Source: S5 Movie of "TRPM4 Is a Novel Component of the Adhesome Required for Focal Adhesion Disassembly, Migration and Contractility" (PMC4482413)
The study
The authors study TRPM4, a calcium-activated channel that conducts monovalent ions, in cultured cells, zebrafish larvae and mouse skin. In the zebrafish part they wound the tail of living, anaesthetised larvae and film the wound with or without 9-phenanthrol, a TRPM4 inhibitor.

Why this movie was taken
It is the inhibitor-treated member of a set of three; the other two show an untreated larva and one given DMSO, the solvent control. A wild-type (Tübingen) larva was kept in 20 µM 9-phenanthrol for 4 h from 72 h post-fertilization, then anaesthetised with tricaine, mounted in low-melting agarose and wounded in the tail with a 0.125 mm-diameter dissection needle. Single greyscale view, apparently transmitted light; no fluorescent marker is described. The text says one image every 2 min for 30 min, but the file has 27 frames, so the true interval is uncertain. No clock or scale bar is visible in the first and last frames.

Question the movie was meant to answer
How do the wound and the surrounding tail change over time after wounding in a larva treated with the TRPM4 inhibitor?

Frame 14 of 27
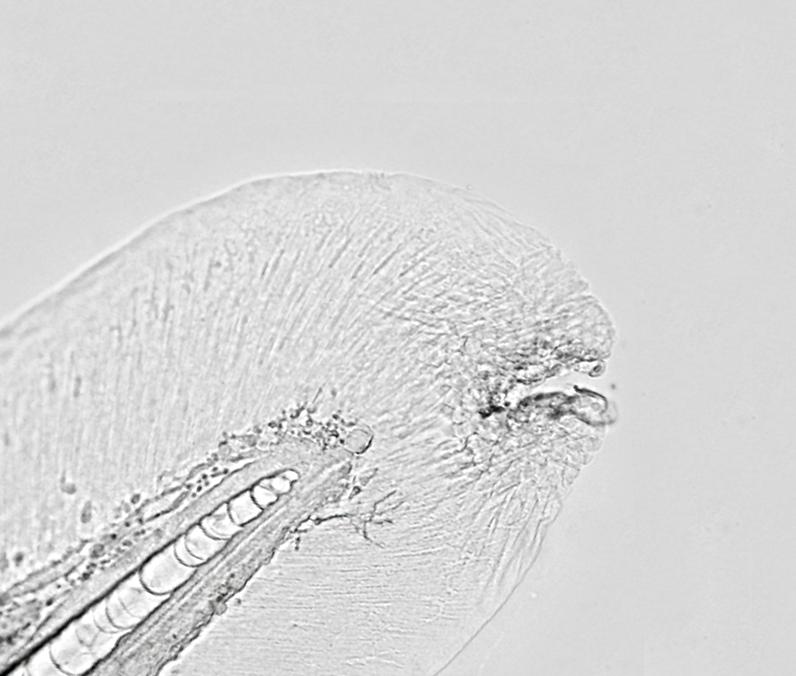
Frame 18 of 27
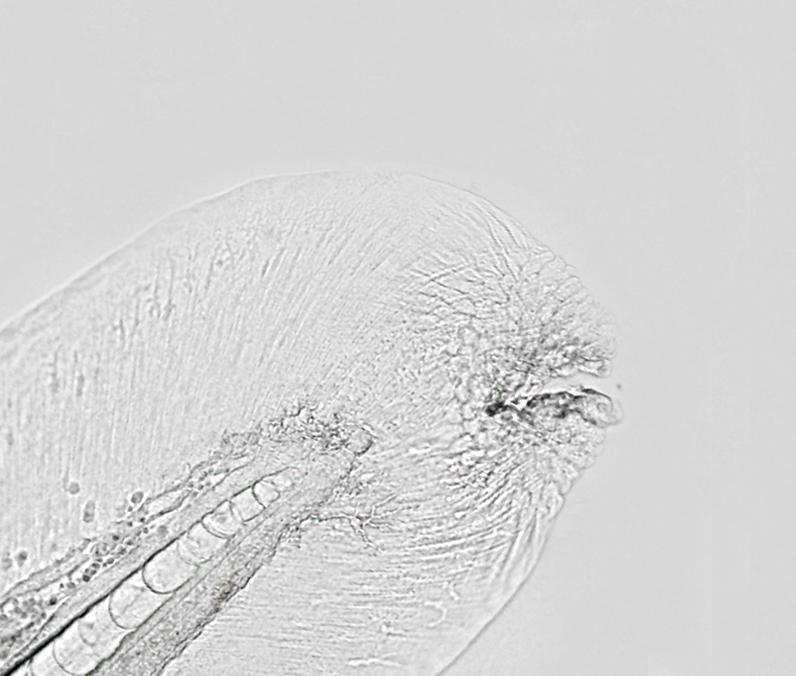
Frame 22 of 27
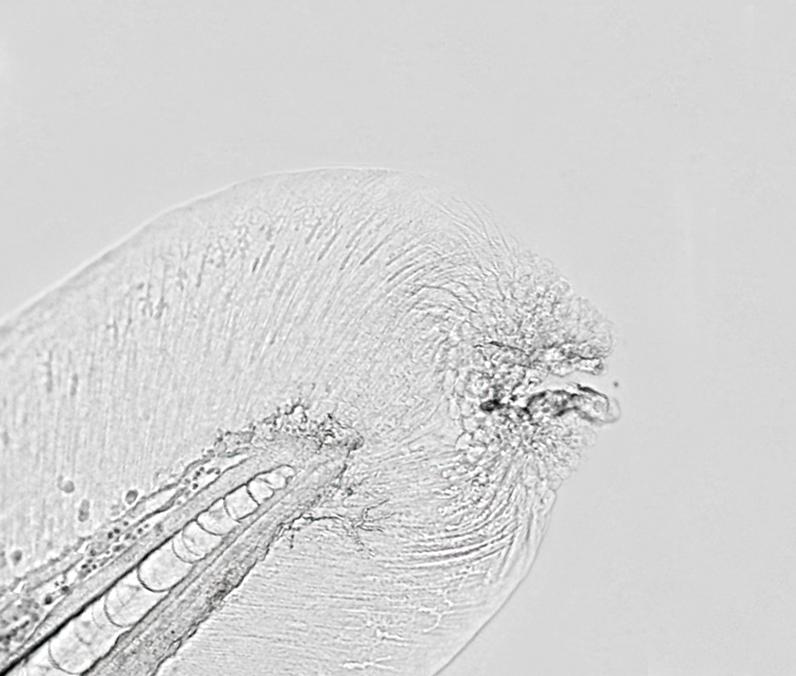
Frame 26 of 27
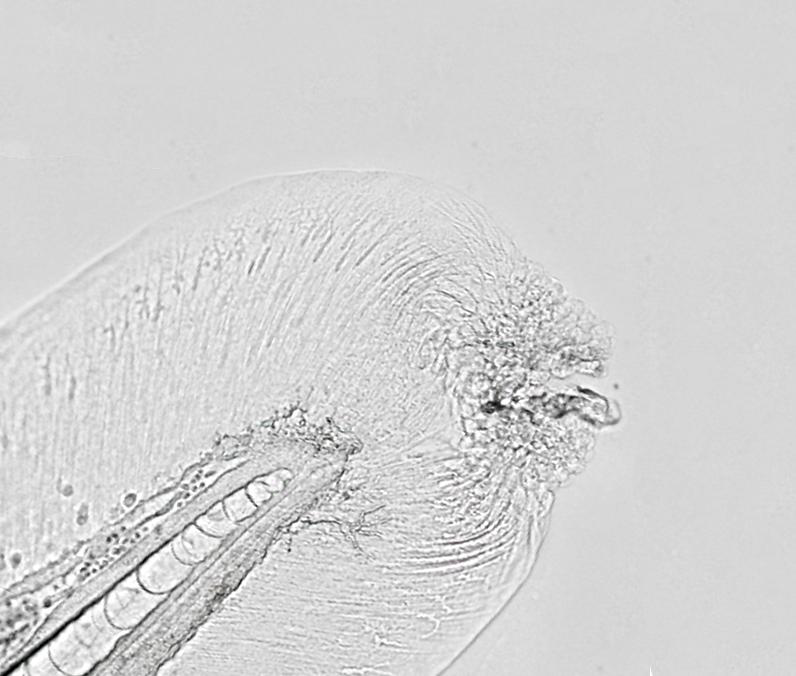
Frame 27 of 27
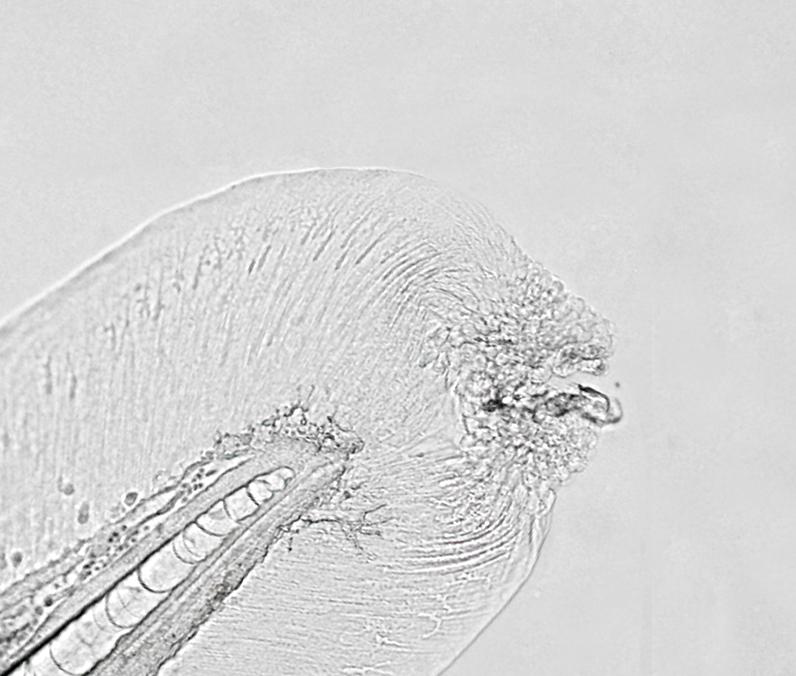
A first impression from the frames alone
The rounded-cell territory ends at a sharp curved front instead of fading into the fin. Seen: in the last third, bulging cell relief packs around the inner knot and stops abruptly at a scalloped arc, with nearly smooth fin on the body side. The arc is already hinted at in frames 16-19 and is crisp in frames 21-27, including frames 23-24, when the melanophore is in focus. The notes report crowding but not a border. Inference: graded compression should fade with distance, so a sharp edge suggests a threshold response (cells that swelled, rounded or lost adhesion), the limit of an epidermal layer that buckled or detached as a unit, or a pile-up where a sliding sheet meets a resistance. Which layer forms it cannot be told in transmitted light.

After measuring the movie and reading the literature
Crowded skin around wound ends abruptly
In one drug-treated fish larva, the skin cells gathered round a tail cut end at a fairly sharp curved edge, and this edge lies about where skin being pulled towards the cut gives way to tissue that hardly moves.

Two limits come first. Only one inhibitor movie exists, so repetition cannot be tested, and transmitted light cannot say which skin layer forms the edge.

A zebrafish larva kept in a TRPM4 inhibitor had its tail fin slit. As the slit partly closed, skin cells packed around its inner end. The first reader saw this crowded area stop at a sharp scalloped arc, and reasoned that ordinary compression should fade gradually.

The arc is there in this one larva. I located it in one frame and scored it in another, so chance texture would not pass for an edge. In frames 8-13 it is no steeper than a smooth gradient. From frame 20, 6 of 7 adjacent pairs exceed every simulated smooth gradient, and the last two match a hard step. Its central and lower parts persist through focus changes and added blur. The upper third partly depends on focus.

The reason for surprise is weaker. Compression does not simply decline from the wound. On 15 of 18 usable rays, of 29, tissue near the arc moved further towards the wound than tissue on either side. So tissue shortens on the wound side and lengthens, or slips, on the body side. An edge in relief is a natural result where packed skin meets thinned skin. Kymographs agree: relief recedes and leaves smoother fin. Yet tracking is poorest exactly outside the arc, where only 8-14 of 29 tracks pass. The arc also moved with its cells only in the lower sector; in the middle, cells seem to have overtaken it, and in the upper part the detected line went the other way. Pile-up, slip and focus therefore remain open, and no measurement here tests swelling or lost adhesion.

Neither control shows a scalloped arc by eye, and 12 of 12 control pairs score like a smooth gradient. But closer to the wound the DMSO movie gave steps up to 1.04, along what looks like a dark fold, and both controls are softer in focus. Absence in controls is not established, so nothing here ties the edge to the drug.

The paper reports slower, less complete closure; its figure shows a dark patch at 14 minutes, and the text I read does not mention a border. S3 Fig shows only gene expression. Inward contraction beside still tissue is known from needle wounds of the same fin (PMC7721437). What is left as new is the edge itself, in one larva. Confocal stacks with layer-specific membrane labels, in several larvae per condition, would decide between stretch, slip and pile-up.

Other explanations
1. Slip between layers, or a detached and retracted sheet (about 0.17). For: between frames 12 and 22 travel drops from +17 to -1 px over 18 px; a bright line and smooth wedge lie beside the arc in frames 24-27. Against: no gap is proved; the line may be a phase halo.

2. Pile-up, with cells added to the packed zone at its rear (about 0.10). For: in the middle sector cells travelled further than the arc. Against: the lower sector shows equal movement (n 9). It can also coexist with the main explanation.

3. Threshold swelling, rounding or lost adhesion (about 0.08). For: cells bulge in profile at the outer margin. Against: bulging margins also occur in controls. No volume, calcium or death signal was recorded.

4. Focus or overlapping layers (about 0.10 overall; likely for part of the upper third). For: the upper cluster changes with focus and the upper detected arc moves against the cells. Against: central and lower parts persist through focus changes and blur.

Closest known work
Nearest: PMC7721437 (Kennard and Theriot 2020; passages opened). Needle laceration of the 3-day tailfin; tissue contracts around the wound over 15-20 min; basal cells elongate and move; distant cells polarise but typically do not translocate; basal clusters swell about 50% in hypo-osmotic medium. Same: wound type, stage, inward motion beside still tissue. Differs: no TRPM4 inhibitor, and no sharp compaction border in the passages read.

PMC11361710 (Fister 2024; passages opened): contraction at a transected edge with distal cells nearly still; after burn, collective movement and elongated surface cells. Differs in injury; no measured border in the passages read.

PMC13072079 (xylazine; passages opened): contraction reduced by a myosin inhibitor, and basal cell detachment, without a wound.

PMC6602581 (passages opened): fin collagen after wounds, over hours to days.

Gault 2014 was seen only as cited in these papers. Left as new: the edge itself and its place near the peak of inward travel, in one larva.

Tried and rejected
Fixed-sector radial profiles: the arc is not circular, so the average is blurred, and sigmoid and exponential fits did not separate cleanly.

Same-frame edge widths: selection bias, and the path caught the dark fold in DMSO. Replaced by cross-frame scoring.

Fixed-pattern noise as the reason tissue outside looks still: rejected for the tested pairs where the body shifts; texture correlates after registration (0.66-0.79) and not in raw frames (-0.12 to -0.03 in pairs 16-17, 21-22, 23-24).

My earlier reading that the whole arc is a material line moving with its cells: dropped, as it holds only in the lower sector.

My earlier reading that control pulling clearly reaches further: weakened after the return check.

